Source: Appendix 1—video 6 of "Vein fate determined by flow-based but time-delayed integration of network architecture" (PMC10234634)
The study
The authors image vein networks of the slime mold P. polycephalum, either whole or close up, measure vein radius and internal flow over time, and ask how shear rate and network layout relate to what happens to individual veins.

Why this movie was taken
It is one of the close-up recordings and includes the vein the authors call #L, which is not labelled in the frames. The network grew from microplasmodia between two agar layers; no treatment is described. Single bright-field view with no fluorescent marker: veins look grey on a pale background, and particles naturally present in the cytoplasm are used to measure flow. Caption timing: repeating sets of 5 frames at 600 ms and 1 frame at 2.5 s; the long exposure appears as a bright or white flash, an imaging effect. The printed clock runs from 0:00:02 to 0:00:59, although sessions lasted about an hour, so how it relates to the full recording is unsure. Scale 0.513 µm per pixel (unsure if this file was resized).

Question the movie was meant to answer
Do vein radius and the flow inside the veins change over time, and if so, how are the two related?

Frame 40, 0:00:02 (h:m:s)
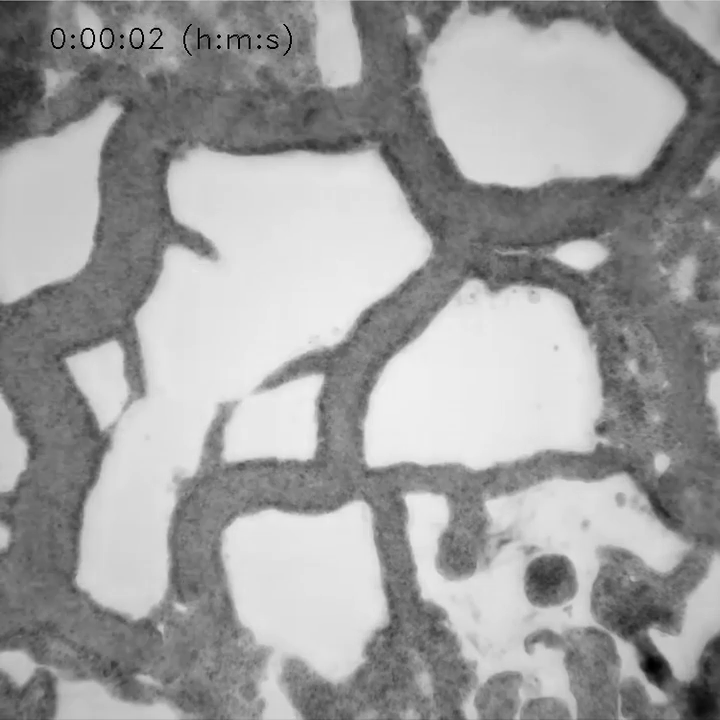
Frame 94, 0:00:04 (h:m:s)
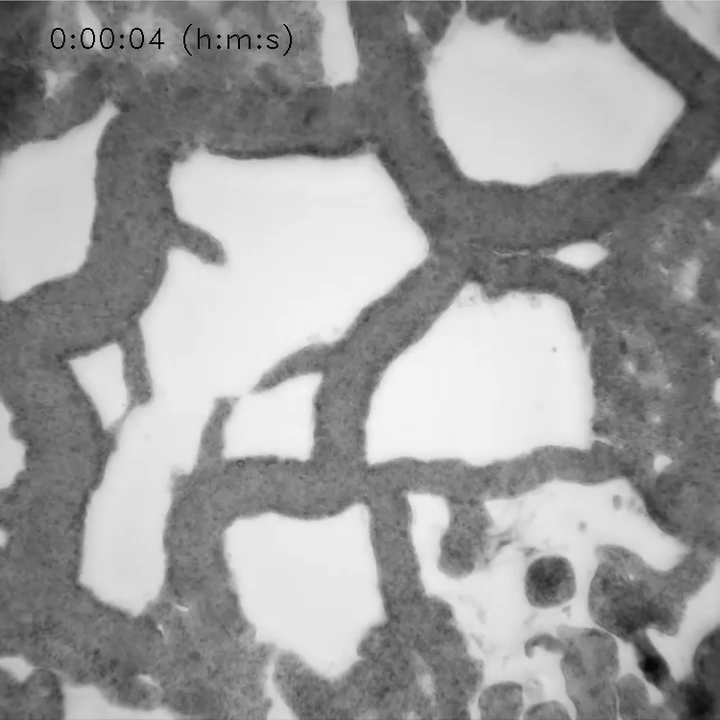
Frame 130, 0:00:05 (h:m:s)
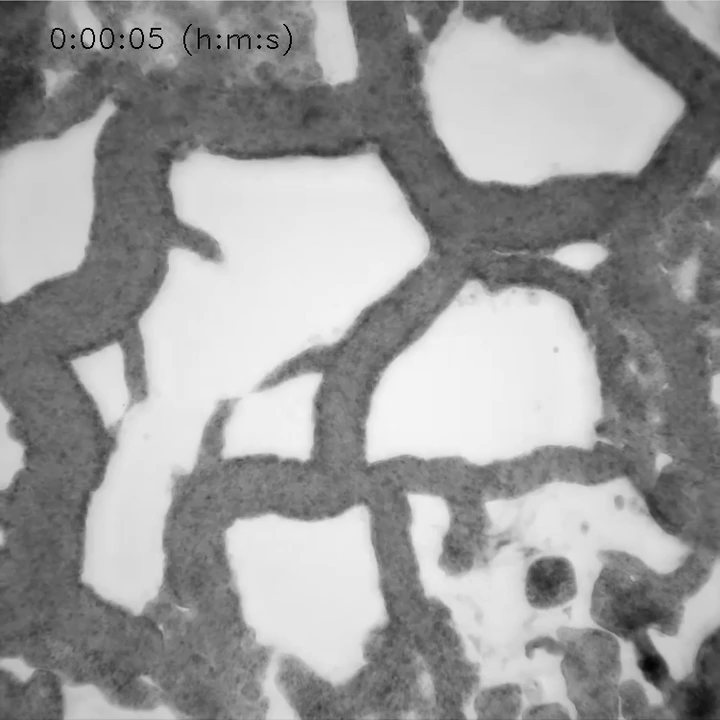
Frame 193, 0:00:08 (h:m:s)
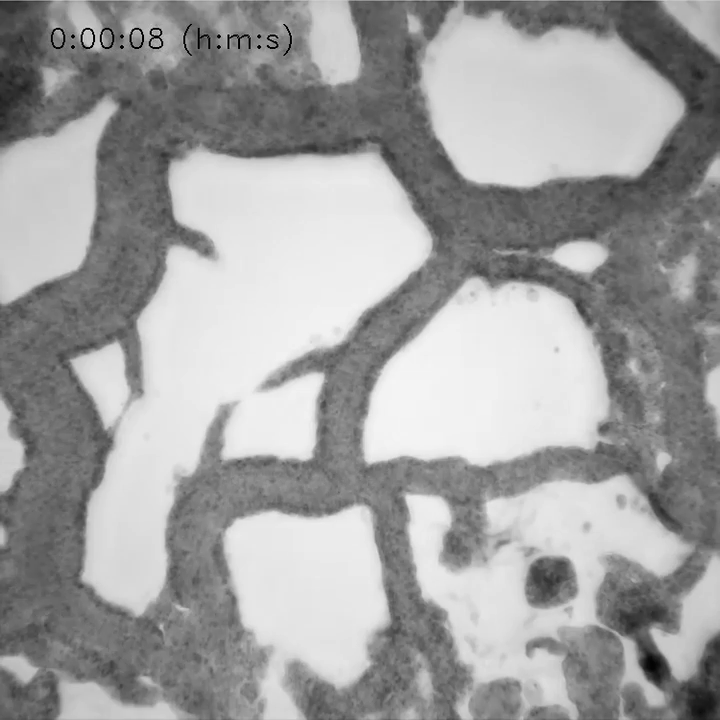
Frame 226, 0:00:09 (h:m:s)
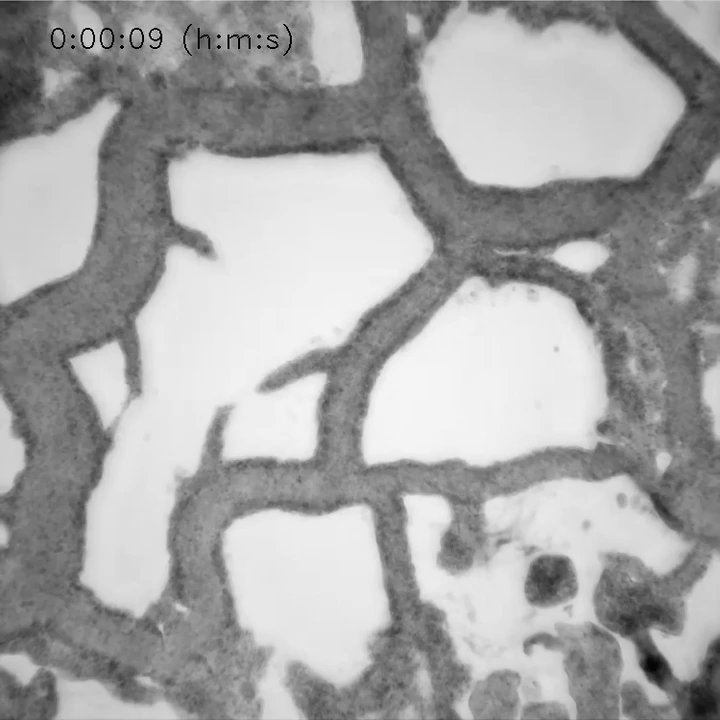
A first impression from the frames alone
A slit between two parallel veins seems to lengthen into the junction, possibly narrowing the diagonal vein's mouth on the upper trunk. In the early close-ups (frames 40-94) a short pale slit lies to the side of the junction, and the trunk's granular core runs broadly into the diagonal vein. From about frame 823 the slit is a longer, thinner line with dark borders reaching close to the junction corner (frames 1111-1318). The diagonal vein now meets the trunk through what looks like a tighter neck and lines up more directly with the arched vein. Inference: a new wall may be partitioning the junction, or two veins may be separating along a seam. Either would change the flow entering the diagonal vein without closing the vein itself, and could help explain why that vein slims while the trunk widens. The notes describe radii along veins but not the resistance of the orifice. Against this, the slit may only look longer because the swelling trunk presses against its neighbour, and bright field does not show whether the line spans the full depth.

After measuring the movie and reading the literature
Slit between slime mold veins shifts, then retreats
A pale gap between two touching slime mold veins looks as if it grows into their junction, but its tip shifts by only a few pixels, back and forth as the neighbouring veins swell and thin, and in the reported stretch the side vein's mouth narrows no more than the vein itself.

No wall can be shown or excluded by depth here: optical sections and labels do not exist, and the decoded frames are too far apart to follow granules. What follows is from one slit at one junction, over 21 pulse cycles, 6 of them in the reported stretch.

A thin arched vein lies against the thick trunk, with a pale slit between them beside the mouth of the diagonal vein. The first reader saw the slit lengthen toward the junction and proposed a new wall narrowing that mouth.

Part of this is there. The slit becomes thinner and fainter, its left tip moves about 5 px toward the junction, and the neck narrows from 48 to 42 px at pulse peaks. One measurement speaks for the reader: at equal diagonal width the tip still advances, from -62 to -65 px in the stretch and -70 px soon after, though a half-maximum tip does not show this.

The inference of throttling fails in the stretch where it was made. Neck width relative to the vein is flat over 6 cycles, and the distance from slit tip to opposite corner, relative to the vein, increased. The tip moves with diagonal width in 20 of 21 cycles, and what remains at matched width follows trunk width over seven time bins. By frames 2050-3500, beyond what the first reader saw, the slit is an open hole and the tip has retreated. A quiet patch of cytoplasm and a faint streak ahead of the slit were present in the first window; the streak strengthened around 1011-1410 and was gone later. Granule change at the mouth fell and recovered with the diagonal vein.

The end of the movie is less tidy. After about frame 3500 the trunk swells to 90 px, the tip advances again, the mouth falls from 59 to 48 px, and it begins to shrink before the diagonal vein does. Neck/diagonal slips to 0.95. This is a single event and its cause is untested; I leave it as the surviving version of the reader's idea, at low probability.

My reading is a gap between two touching veins, distorted as they change calibre. That calibre is the cause is inferred from correlation, and the wide late slit shows trunk pressure is not the only influence.

The paper does not discuss the slit in what I read. Its plots for vein #L show shrinkage and recovery, resembling the diagonal vein, an unlabelled match. The nearest other work opened is coalescent angiogenesis in chick vessels, a progressive process. None of five other movies has comparable geometry.

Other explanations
1. A new wall partitions the junction and throttles the diagonal vein. For: early tip advance with one definition; streak stronger at 1011-1410; after ~3500 the mouth shrinks (59.0 -> 54.4 -> 53.0 px) while the diagonal is still about 45 px, before it drops to 42.6. Against: in the reported stretch mouth relative to vein width rose; tip retreats by 2800-3500; streak present at the start and gone later; turnover recovered. The late sequence is one event, during trunk swelling. About 6%.
2. The veins unzip a little at the seam without effect on flow. For: matched-width advance at a fixed threshold, late return to about -67 px. Against: half-maximum tip disagrees; the advance reverses in between. About 12%.
3. Threshold, focus or drift artefact only. For: the two tip definitions diverge, by over 10 px late. Against: speck drift of a few px was subtracted; contrast change and opening are visible by eye. About 4%.

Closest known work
Nearest paper opened: PMC10234634 (source, same movie): vein radii change and recover under delayed shear feedback; what it lacks is any account of the slit or mouth. PMC8669669 (opened): coalescent angiogenesis in chick membrane, where gaps between parallel capillaries are eliminated, and intussusceptive splitting by pillars; similar geometry, but another organism and a progressive change. What is left as new is only that one inter-vein gap shifts by a few px with its neighbours' calibre. Abstract openings only: PMC10706262 (zebrafish pillars), PMC13635908 (circumferential actin in Physarum tubes), PMC7810851 (Physarum networks before and after fusion).

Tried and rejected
Total slit length (right end unstable). Single-frame tip at low threshold (jumps into granule texture). Granule tracking (kept frames too far apart; temporal SD used). Trunk trend leading the diagonal (rho-like peak -0.46 at 280 frames, the best of 21 lags; not interpreted). Other movies as repeats. My first claim that the mouth has no history of its own: true for neck/diagonal in the reported stretch, withdrawn for the whole movie.

